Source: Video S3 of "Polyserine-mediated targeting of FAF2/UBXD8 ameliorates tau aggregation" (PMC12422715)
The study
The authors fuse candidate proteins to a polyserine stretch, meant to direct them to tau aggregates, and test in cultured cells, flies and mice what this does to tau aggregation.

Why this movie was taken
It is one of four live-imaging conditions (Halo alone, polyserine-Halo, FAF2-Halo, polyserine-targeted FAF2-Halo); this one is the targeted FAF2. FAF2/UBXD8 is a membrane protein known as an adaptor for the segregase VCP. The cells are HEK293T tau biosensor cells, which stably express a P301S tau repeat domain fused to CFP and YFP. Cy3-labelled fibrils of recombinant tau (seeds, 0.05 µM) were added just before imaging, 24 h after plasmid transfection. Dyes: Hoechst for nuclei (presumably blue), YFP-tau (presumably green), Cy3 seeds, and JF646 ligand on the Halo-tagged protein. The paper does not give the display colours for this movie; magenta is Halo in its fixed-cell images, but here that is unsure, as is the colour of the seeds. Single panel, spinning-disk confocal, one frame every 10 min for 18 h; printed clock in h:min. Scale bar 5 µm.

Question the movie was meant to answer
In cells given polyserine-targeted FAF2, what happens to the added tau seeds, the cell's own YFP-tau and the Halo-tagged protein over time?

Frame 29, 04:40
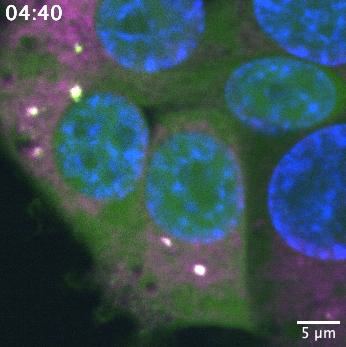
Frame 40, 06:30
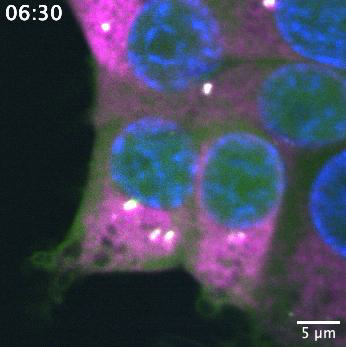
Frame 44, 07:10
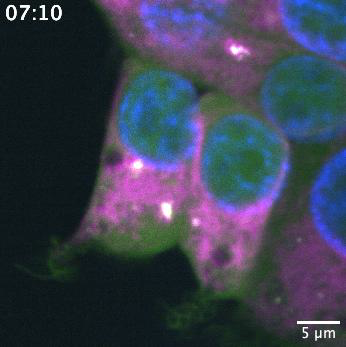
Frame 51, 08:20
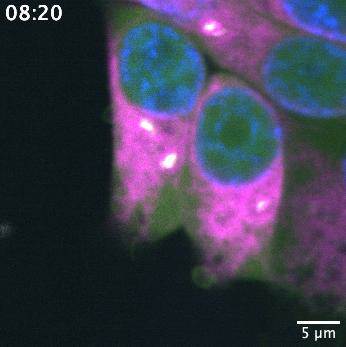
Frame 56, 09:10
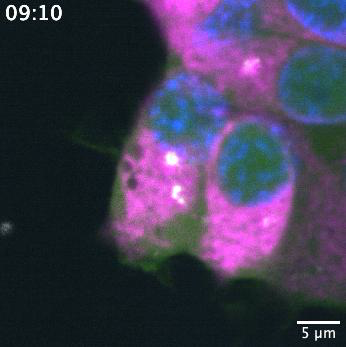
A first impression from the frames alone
Seeded tau foci persist for over 13 h but stall at about 2 µm² while soluble YFP-tau remains available. Frames: several foci carry YFP-tau from about 03:10–04:40, and the best-tracked one enlarges early, then fluctuates around 2 µm² to 16:50 without lasting growth or clearance. Diffuse YFP-tau is still visible in the right cell's nucleus and at the margins. Established: in this sensor a cytosolic seed normally recruits monomer until large inclusions form, as the notes report for the companion movies. Inference: targeted FAF2 may cap or turn over growing ends, holding a small steady-state aggregate, instead of removing seed. Foci that stay enclosed in endolysosomes, or low seed delivery, would look similar.

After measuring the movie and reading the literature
Tau seeds persist but stay small
In the one movie of cells making tau-targeted FAF2, a followed tau seed stayed a small speck for over 13 hours while soluble tau remained, whereas control cells formed inclusions about ten times larger; the paper already reports and plots this.

Three tests the mechanism needs cannot be run on these files: exchange of tau in the foci, a marker for seeds still inside lysosomes, and low-FAF2 cells in the same field. So cause is untested; what follows is what is seen.

One focus beside the left nucleus could be followed for about 13.9 h in the only targeted-FAF2 movie. It neither disappears nor becomes a large inclusion. Its area goes from 1.6 µm² to 2.6-3.0, and no focus sampled anywhere in the field exceeds 4.1 µm². All left-cell foci together stay at 1.9-4.8 µm². The same measurement follows inclusions to 32-38 µm² with Halo alone, about 29 with polyserine, and 8-12 in one untargeted-FAF2 cell and up to 34.7 in a low-Halo one. Soluble sensor is still there: nuclear green falls about 28% in 12.7 h.

Several measurements go against a clean stall. Split in time, the track still rises at 0.19 µm²/h from 04:40 to 09:00 and is flat by both outlines only from 09:10, when the cells are rounding. The half-maximum outline keeps a small positive slope overall. The right cell's foci rise from nearly nothing to 4.1 µm² late, though they also come into focus. The early enlargement occurs equally in red, which carries seed and Halo, so clustering of seeds explains it about as well as tau recruitment.

Do foci carry YFP-tau? White is the seed colour, so brightness alone is no evidence. The followed focus and one in the upper cell show extra green/yellow relative to free seed; the right-cell focus looks like seed alone at first, as in the paper's insets, where a small YFP spot appears by 06:10.

The paper already states and plots the result: its Fig. 4 title and text say seeds persist and do not appreciably grow, and Fig. 4B is flat for 10 cells over 400 min. On mechanism, suppression survives VCP knockdown but is weakened by blocking ubiquitination or the proteasome; tau is lower in aggregate-bearing targeted-FAF2 cells, and the model draws both blocked aggregation and degradation. The reader's 'cap or turn over' is thus compatible but not shown by this movie. Elsewhere, FAF2 knockout increases seeding without changing uptake.

What is left as new is small: the hours after 400 min, for one focus, with cell rounding as a confound. Arrest of growth already begun is possible but I give it 0.1.

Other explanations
(1) Foci are mostly seed held in endolysosomes: 20%. For: seed is shown in white (Fig. 4A), so white foci do not prove YFP; the right-cell focus adds near-neutral colour (81,75,81 at frame 29). Against: the followed focus has excess green/yellow (64,72,36 at frame 26; free seed 36,36,36 to 38,38,38), and the paper's 06:10 inset shows a small YFP spot on another seed.
(2) Early enlargement is seed clustering or focus change, not YFP growth: 50%. New test, favouring it: red area (seed plus Halo) rises with green area, 1.38 to 2.70 and 1.45 to 2.70 µm², frames 16-28. Against: the colour shifts toward YFP over the same frames.
(3) The late flat phase reflects sick, rounding cells: 25% as a contributor, raised because flatness by both outlines starts only at 09:10. Against as the whole cause: by then controls' kind of fast growth (tens of µm² in hours) was already absent, though S1 and S2 growth itself began only at about 10-12 h.
(4) Long lag or low seed dose in these cells: 15%; the paper's n=10 argues against.
(5) Soluble tau ran out: 5%. (6) Clipping fakes the plateau: 5%; area follows growth to 38 µm² in S1.

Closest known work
PMC12422715 (source, opened): same movie and same claim; left over here are only the later hours and the area track of one focus. PMC11707990 (nearest other paper opened): FAF2 knockout raises tau seeding in biosensor cells without changing uptake, the loss-of-function mirror; the passages read do not follow single seeds. PMC12926022 and PMC9894937: opened only by word search, no match, so known from abstracts: polyserine assemblies localize tau seeds; VCP disaggregates tau fibrils, a clearance outcome. PMC9934293 and PMC5818177: abstracts only, not opened (polyserine condensates as growth sites; seeds escaping damaged endomembranes).

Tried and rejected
RGB unmixing of YFP, seed and Halo: sensible for free seed (neutral) and pure YFP inclusions (about 0.4:1:0), but gives impossible negative values by frames 32-42, so late YFP content is not claimed. Whole-field area with a wide background: rejected for this movie because it flags whole cells. Red area after frame 30 merges with the Halo-filled cytoplasm and was not used. My earlier wording that the plateau begins at 04:40 is withdrawn: subdividing the track shows slow growth to 09:00. Late right-cell rise is reported as unresolved, since focal plane changed. No non-transfected cell in this field could be matched.

